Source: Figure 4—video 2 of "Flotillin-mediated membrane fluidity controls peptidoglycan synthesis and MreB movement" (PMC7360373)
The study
The authors ask what flotillins, a class of bacterial membrane proteins, do in the rod-shaped bacterium Bacillus subtilis. They compare strains with and without flotillins, in rich and in minimal medium and with or without a chemical that fluidises membranes, and examine the membrane, cell wall synthesis and the cytoskeletal protein MreB.

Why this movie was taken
It is one of six movies of MreB across strains and growth conditions. This one shows strain 4070, with both flotillin genes intact, growing exponentially in Spizizen's minimal medium (SMM) at 37 °C. The native mreB gene is deleted and replaced by a functional, xylose-inducible mRFPruby-MreB fusion, so the greyscale signal is MreB. Imaging is by TIRF microscopy (561 nm laser), which shows only fluorescence close to the coverslip. Single panel. The caption gives 1 image per second over 30 s, and also a 2 s exposure, which does not fit that rate. No clock or scale bar is visible; the file contains repeated frames.

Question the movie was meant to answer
How is MreB distributed in cells growing in minimal medium, and how, if at all, does it change position over time?

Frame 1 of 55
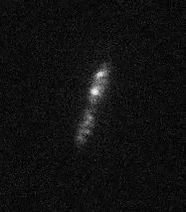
MreB, the bacterial actin homologue, is assembled here into separate patches on the membrane of a *Bacillus subtilis* rod, or more likely two rods joined end to end, since the signal almost vanishes at a mid-length gap that probably marks a division site. From other work, MreB polymerises with ATP into short, membrane-bound filaments that align roughly across the long axis, where membrane curvature is greatest. These filaments carry the elongation machinery, including the RodA glycosyltransferase and its class B partners PBP2A and PBPH; class A penicillin-binding proteins build wall alongside it (PMC11208587). Wall synthesis pushes the complexes around the circumference at tens of nanometres per second, inserting new peptidoglycan as hoops so the cell lengthens without widening.

Both flotillins are present in this strain, and minimal medium slows growth, so the movie asks how MreB behaves when demand for new wall is modest.

At this moment one half carries two strong foci, one of them slightly elongated across the rod, while the other holds several weaker patches over a diffuse haze, probably unresolved or unassembled mRFPruby-MreB. The weaker half may contain less polymer, or may simply sit farther from the coverslip, as TIRF reports only the nearby membrane. One frame cannot show whether any patch is moving.

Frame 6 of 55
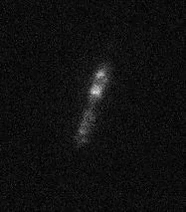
The MreB assembly nearest the presumed division site is spreading across the rod. Its compact focus, which began toward one side, broadens stepwise over this interval until its signal reaches farther toward the opposite side, while its position along the cell barely changes. That direction fits a filament complex being carried around the circumference by wall synthesis. With only about 3 s elapsed (30 s shared across 55 frames, some repeated), the expected travel is close to the resolution limit, so the twin peaks now seen within it may be noise. A neighbouring filament moving into the evanescent field, or new subunits assembling beside it, could look the same.

The other strong focus, toward the pole, stays in place but dims and loses some of its crosswise extension. The weaker half also fades, its patches too faint to track. Since most of the signal declines together, bleaching of mRFPruby is a likelier cause than widespread filament disassembly.

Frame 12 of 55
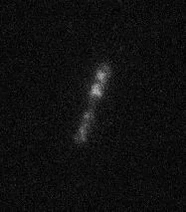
MreB beside the presumed division site keeps shifting its weight across the rod, while every assembly holds its position along it, over roughly another 3 s. The bright crosswise twin peaks merge into a dimmer, less sharply defined patch, so they were probably noise or short-lived overlap of filaments. The decline is one-sided, however. The flank where the focus began loses about a quarter of its signal, while the opposite edge holds or gains slightly. Even bleaching would dim both sides alike, so this fits filaments slowly carried around the circumference, or loss on one side with arrivals on the other. The polar focus broadens slightly toward its neighbour, and the faint signal along the flank between them recedes, leaving the two assemblies more distinct.

In the weaker half, MreB gathers out of the haze into a modest patch nearer the division site. Bleaching alone cannot produce that gain; a filament assembling there or rotating into the evanescent field could. At tens of nanometres per second, as measured elsewhere, filaments would travel only about 100 nm in this time, so apparent stillness does not mean wall synthesis has stopped.

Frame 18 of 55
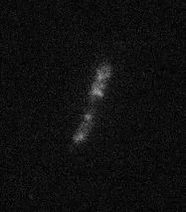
MreB is shifting across the rod in both halves, and in opposite directions, over roughly 3 s, while the main accumulations keep nearly the same positions along it. In the brighter half, the assembly beside the presumed division site changes from a broad patch into a narrower, oblique band reaching toward one flank. Signal at that flank rises by about a third as the other side fades, so uneven loss of filaments cannot account for it; filaments must have moved or joined there. The neighbouring polar focus becomes dimmer and more diffuse, and weak signal now bridges the two.

In the weaker half, MreB sharpens into a compact focus near the division site, which drifts the same way by about 100 nm, taking a probable scale from the spot and rod widths. At the polar end a brightening patch shifts the opposite way by roughly 200 nm. Opposed shifts within one rod cannot come from stage drift or rolling. They suit filament complexes driven independently around the circumference, as reported for neighbouring complexes (PMC5854468). At the polar end, one filament fading as another assembles beside it would look much the same.

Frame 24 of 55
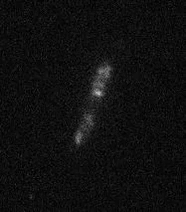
MreB condenses into a tighter, brighter focus beside the presumed division site over roughly 3 s, lying between the rod's midline and the flank toward which its weight had been shifting. The side it came from keeps draining while the focus gains about a fifth in peak signal, which bleaching cannot do. Its outermost reach stops advancing and recedes a little, so the crosswise travel has stalled. Filaments drawing together or overlapping, or new subunits joining there, would explain the gain.

Toward that half's pole, MreB signal fades from the inner patch and gathers nearer the cell end. Transport by hoop-wise wall synthesis should not carry filaments lengthwise, so one assembly has probably replaced another.

In the other half, the focus near the division site disperses progressively into haze, while the polar patch completes its shift onto one flank. That sideways step, perhaps 100 nm, continues the earlier one and slows at the rod's edge, where a filament following the curved wall should appear to slow. The flank itself brightens before it fades, so loss from the patch's inner side is not enough to explain the shift, although new assembly at the flank might.

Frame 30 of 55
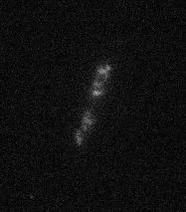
MreB beside the presumed division site is probably moving around the circumference, now back the way its weight came. Its tight focus stretches into a short crosswise band, and the brightest part shifts steadily toward the opposite flank without moving along the rod. The shift is perhaps 100-150 nm in about 3 s, assuming a typical rod width, which fits the tens of nanometres per second measured elsewhere for filaments driven by wall synthesis. Other patches do not shift with it, and a speckle outside the cell stays put, so stage drift is unlikely. The band also dims and leaves a weaker arm on the side it is leaving. The leading side gains almost nothing, so unequal filament loss remains possible. Either one complex has reversed, as tracked complexes often do (PMC11208587), or filaments travelling the other way now dominate.

Toward that half's pole, MreB becomes more distinctly concentrated in an oblique band as the signal between the two assemblies thins, consistent with local filament turnover.

In the other half, haze gathers into a patch nearer the division site while the polar patch fades on its flank. It does not visibly travel farther, as expected if its filaments have reached the edge of the membrane that TIRF can see, though disassembly would look the same.

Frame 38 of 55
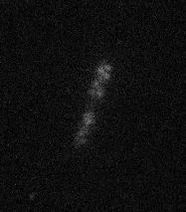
MreB beside the presumed division site is dispersing. Over roughly 4 s its crosswise band widens, then separates into two weak lobes. The once-brighter lobe fades as it edges out to its flank, while the opposite arm, which merely holds its signal, becomes the stronger one. Signal at the rod's midline there falls by more than half while the whole rod loses under a tenth, so bleaching is not the cause. A filament complex carried around the side wall and out of the evanescent field, leaving another behind, would produce this; disassembly of the middle of the band would look similar. The surviving arm shows that the assembly contained more than one filament and did not move as a whole.

Toward that half's pole, the oblique band weakens while MreB gradually builds into a new patch just inward along one flank, probably by local assembly or a filament rotating into view.

In the other half, MreB consolidates into a rounder patch near the division site as the polar patch spreads into haze. These local gains argue against bleaching or loss of focus alone, and favour continuing turnover and rearrangement.

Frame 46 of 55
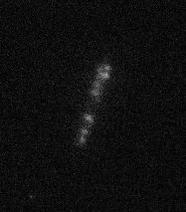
MreB is gathering into more discrete assemblies in both halves over roughly 4 s. In the half that was brighter at the start, the new patch inward from the pole gains about half again in signal and extends crosswise. The polar signal beside it narrows to a small focus on the same flank, slightly brighter than before. Local assembly or a filament rotating into the evanescent field could explain the growing patch.

Beside the presumed division site, the two weak lobes give way to one patch, as the weight passes progressively from the stronger lobe across the midline toward the flank whose lobe had been fading. Signal rises on that side and falls on the other. Crosswise travel would do this, and so would one lobe fading while the other grows; the signal is too faint and broad to decide.

In the other half, MreB tightens into a compact, oblique focus near the division site, and the polar haze resolves into two small patches. Both halves gain about 7% in total signal together, so the rod may have settled slightly toward the coverslip or focus, but that would not turn two lobes into one or favour single patches so strongly. No assembly visibly travels lengthwise, so local turnover with short crosswise motion remains the likeliest account.

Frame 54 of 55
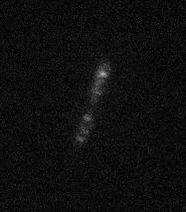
MreB is concentrating into one assembly in the half that was brighter at the start while its other assemblies disperse, over roughly 4 s. The patch inward from the pole tightens into a short crosswise band as the polar focus beside it fades, and its peak moves from the flank to the rod's midline, mostly late in the interval. The step is about 200 nm, or near 50 nm/s, if the scale judged from spot and rod widths holds. Signal rises ahead of the band and falls behind it while the whole rod dims, so unequal loss alone cannot explain the shift. Foci in the other half shift only slightly the same way and the next patch along this half stays put, so drift is unlikely too. This is the clearest case for filaments carried around the circumference.

Beside the presumed division site, the single patch I described loosens into haze reaching toward the gap, so it was short-lived. In the other half, the oblique focus shrinks to a dimmer, round one, and the patches toward the pole weaken, by disassembly, bleaching or both.

Across the movie, MreB remains patchy and keeps rearranging without clear lengthwise travel. Several patches shift crosswise, in both directions, at a few tens of nanometres per second, but the paths are too short and too few for a reliable average.

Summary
MreB forms short, membrane-bound filaments. Other work shows that these associate with the elongation machinery and are driven around the cell by wall synthesis, so new peptidoglycan is inserted as hoops. In this rod, probably two cells joined at a division site, MreB stays in patches for the whole movie, but patches shift across the rod, fade and form anew. The 55 frames hold 28 distinct images, taken here as one per second.

At the start, one half holds two strong foci and the other several weak patches. By about 6 s both strong foci have dimmed, and the one beside the division site is moving its weight across the rod. By about 12 s it has condensed nearer one flank, while in the other half a polar patch has shifted the opposite way. By about 15 s the condensed focus is moving back, and by about 19 s it has split into weak lobes. By about 27 s the strongest assembly is a short crosswise band toward the pole, moving from flank to midline. Total signal falls by almost half, much of it probably bleaching, but local gains require assembly, filament movement or shifts toward the coverslip.

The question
The movie answers the question in outline. In minimal medium, with both flotillins present, MreB occupies several discrete patches along both halves over a diffuse background, with little at the presumed division site (frames 1, 12, 24, 38 and 54).

Patches change position mainly across the rod. The clearest shifts are in the band toward the pole (frames 46–54) and the polar patch of the other half (frames 12–24), where signal rises ahead and falls behind; the assembly beside the division site also shifts, first one way (frames 1–24) and then the other (frames 24–32). They run in both directions, sometimes at once, which excludes stage drift. This fits circumferential motion, at roughly 30–60 nm/s if the scale judged from spot and rod widths is right. Other patches stay put until they fade; in earlier work only about a third of patches showed directed motion (PMC5467245). Where one patch fades as a neighbour forms, turnover can mimic movement, and each image seems to average about three exposures, which smooths faster changes. The average speed cannot be fixed from one rod. Captions of companion movies report perpendicular rotation at about 93 nm/s for this strain in rich medium and 66 nm/s for the flotillin mutant in minimal medium; one strain cannot show a flotillin effect.

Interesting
First, MreB seems to return to a previously occupied position. The late band (frame 54) lies at nearly the same distance along the rod as the polar-side focus in frame 1, after that signal had spread out. This could mean preferred insertion zones, or chance. Confidence is low; kymographs of many cells, compared with randomised positions, would test it.

Second, the mid-length gap remains poor in MreB throughout. MreB may be kept away from a forming septum, or the constricted membrane may lie beyond the evanescent field. I am confident of the low signal, not its cause. A membrane dye and labelled FtsZ, with widefield imaging, would separate these.

Third, the assembly beside the division site shifts toward one flank and then back (frames 1–24, then 24–32). It may be one complex reversing: tracking around the whole circumference found that about half of synthesis runs end in a reversal or pause, perhaps because synthases at the two filament ends pull against each other (PMC11208587). Equally, two filaments travelling in opposite directions may have crossed. I am fairly confident of the shifts, not of the reversal. Sparse single-molecule labelling of MreB in upright cells would decide.

